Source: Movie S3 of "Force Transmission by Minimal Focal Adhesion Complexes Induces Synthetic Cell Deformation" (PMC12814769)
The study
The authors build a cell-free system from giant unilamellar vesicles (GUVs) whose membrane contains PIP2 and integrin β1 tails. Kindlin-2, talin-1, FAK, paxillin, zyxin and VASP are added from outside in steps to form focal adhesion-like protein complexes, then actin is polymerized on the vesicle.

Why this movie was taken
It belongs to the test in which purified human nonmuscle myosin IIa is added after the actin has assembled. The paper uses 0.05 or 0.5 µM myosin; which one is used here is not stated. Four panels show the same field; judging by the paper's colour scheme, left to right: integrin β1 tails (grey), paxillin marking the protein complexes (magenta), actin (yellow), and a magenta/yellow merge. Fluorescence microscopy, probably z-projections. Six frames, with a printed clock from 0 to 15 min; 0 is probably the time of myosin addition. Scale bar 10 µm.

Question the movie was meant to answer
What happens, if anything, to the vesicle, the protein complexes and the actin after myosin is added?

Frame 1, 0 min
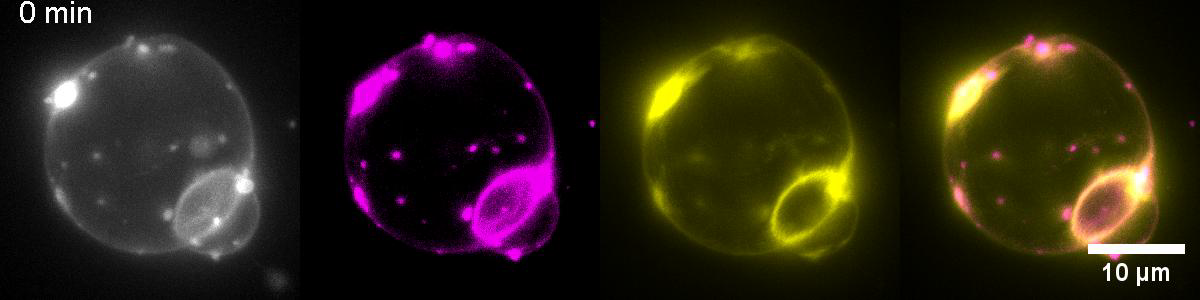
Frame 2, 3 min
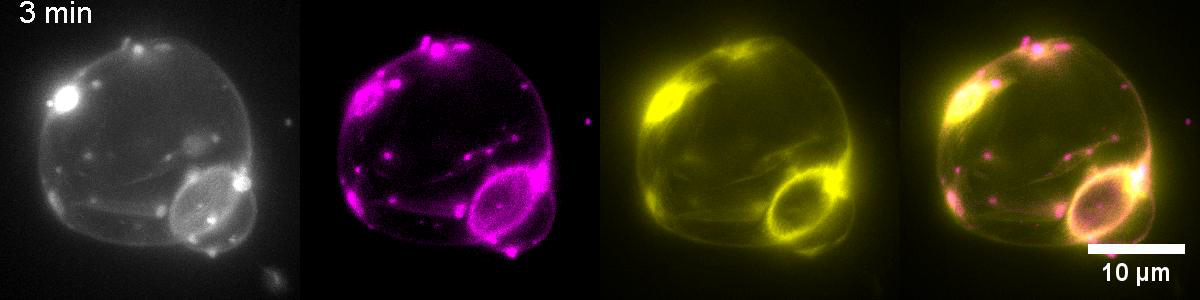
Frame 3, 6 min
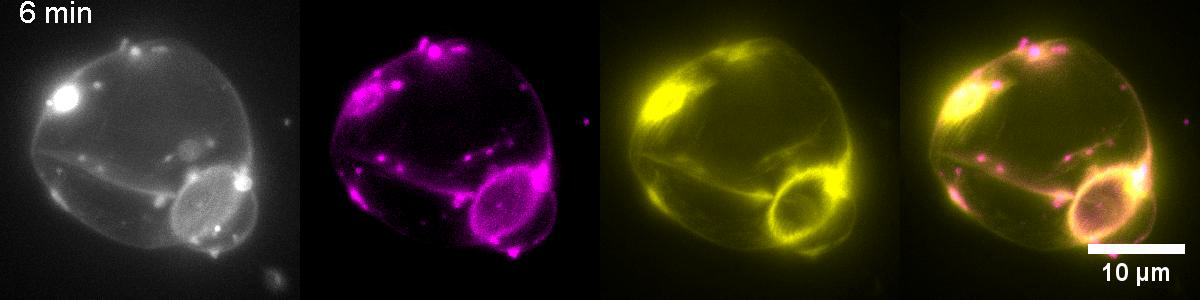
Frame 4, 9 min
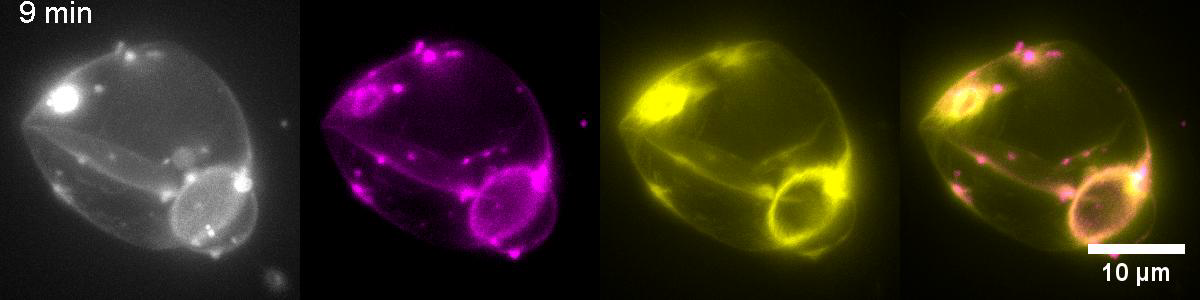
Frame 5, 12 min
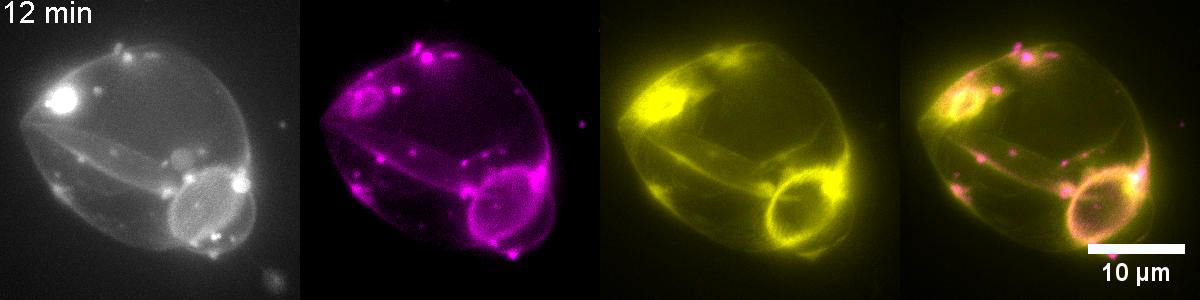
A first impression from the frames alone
The corner and fold travel along the rim while the plaque they pass stays nearly in place. Frames: at 3 min a blunt corner sits beside the rim plaque. By 6 min the corner and the rim end of the fold have moved several micrometres toward the actin-rich patch, and at 9 min they stop beside it. The plaque and most nearby puncta move by less than about a micrometre. Inference: the deformation passes through the composite membrane like a mobile crease rather than being a piece of membrane dragged along. A simple model of contraction between fixed adhesion anchors does not predict this. The patch may pin the crease through its stiffness or its anchored bundles, which is a guess.

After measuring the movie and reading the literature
A membrane fold swings past one still cluster
In one of two vesicles filmed with myosin, the corner of a membrane fold was found about 11 µm further along the vesicle edge six minutes later, beyond a protein cluster that barely moved, while the middle of the fold carried another cluster with it.

Myosin contracts the actin coat of this vesicle and the membrane folds. Does the fold's corner travel past clusters that stay still, and is the fold therefore a mobile crease rather than dragged membrane?

First, the limits. This is one corner in one vesicle. Most of the shift falls between two frames 3 min apart, so the corner was not watched moving. Depth, cause and pinning by the patch are untested.

What is seen is a change of place. The sharpest point of the rim lies 8.0 µm further on at 6 min than at 3 min and another 3.3 µm at 9 min, then stays beside the actin patch. The later positions do not depend on smoothing. The 3 min position does: two of three smoothing widths and the actin channel put it beyond the rim plaque, the narrowest on the patch side. The vesicle did not rotate. The plaque moves under 1 µm per step and cluster C about 0.2 µm.

The first reader overlooked cluster B, which sits on the fold and moves with it, 3.5 then 2.1 µm. Membrane in the middle of the fold is carried, so the claim that it is not dragged is wrong there. The inner end stays at cluster D. B-D remains near 7 µm while the corner-to-B distance grows from 4.1 to 10.1 µm, which one piece of membrane is unlikely to do. The simplest reading, at about even odds, is a fold hinged near D whose rim tip extends into new membrane as it swings. A first corner that flattened while a second formed remains possible, at about 35%.

The only other independent myosin vesicle speaks against generality. In S4, at ten times more myosin, none of four rim corners passes a cluster; the right corner shifts about 4 µm together with its own cluster, which is dragging. S5 and S6 come from the same two vesicles.

Actin striations join the patch to the left rim and could pull the fold; this is inferred. It agrees with the paper's picture of folds joining condensates, which is also the end state here. The paper shows these frames (Fig. 4b and 4d) and describes clusters moving with folds, but I found no mention of the corner's shift. Without the complexes it reports no transmitted force. Moving creases are known in passive sheets and wrinkling in actomyosin droplets. This is a single, uncertain instance of ordinary sheet mechanics in an active membrane.

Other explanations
1. The first blunt corner flattens and the fold gains a separate rim end higher up (about 35%). For: 8 µm in one unsampled step, a blunt and smoothing-dependent 3 min corner, no tip travel in S4. Against: B and D belong to the fold at both times, so at least its middle and inner end are continuous.
2. Projection (about 13%, may coexist): the fold tilts over the front or back wall and its end crosses the outline elsewhere, with C and A at another depth. For: depth is not recorded. Against: the outline itself bulges out at the new site.
3. Rotation or drift (under 2%): landmark rotation at most 0.5 degrees.
4. Pure dragging of one piece of membrane: unlikely for this rim tip given the still plaque and C and the growing corner-B distance, but it is what happens in the middle of this fold (B), and it fits the S4 right corner, which moves with its cluster.

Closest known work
PMC12814769 (source, opened): same vesicle, folds and cluster movement; the corner's shift is visible in Fig. 4b but not described.
PMC10983783 (opened): nearest mechanism. Localized creases or 'd-cones' in thin elastic sheets nucleate, move and are expelled. Differs: macroscopic passive sheets, mostly millisecond dynamics.
PMC4709586 (opened): actomyosin inside a lipid-bounded droplet dents and later wrinkles the interface. Differs: actin inside a droplet, no adhesion clusters; no crease tip moving past markers in the passages read.
PMC11236970 (opened): actomyosin inside vesicles, actin architecture sets shape change. Differs: no moving crease in the passages read.
PMC12139798 (not opened): blebs in actomyosin liposomes.
Left as new: a possible crease tip passing a still adhesion cluster in an actomyosin-coated vesicle, seen once. Eight searches found no such report; only open papers, title and abstract words.

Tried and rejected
Drift and rotation rejected by external bead and rigid fit. First threshold outline followed haze and was dropped. Swapped cluster identity rejected. My first statement that S4 corners stay where they appear was too broad: a closer look shows the right corner moving with its cluster. S2 curvature is unusable because it follows bulges. Saturation lies mainly in the patch and ring by eye; brightening with time was not interpreted. Pinning by patch stiffness is untested.

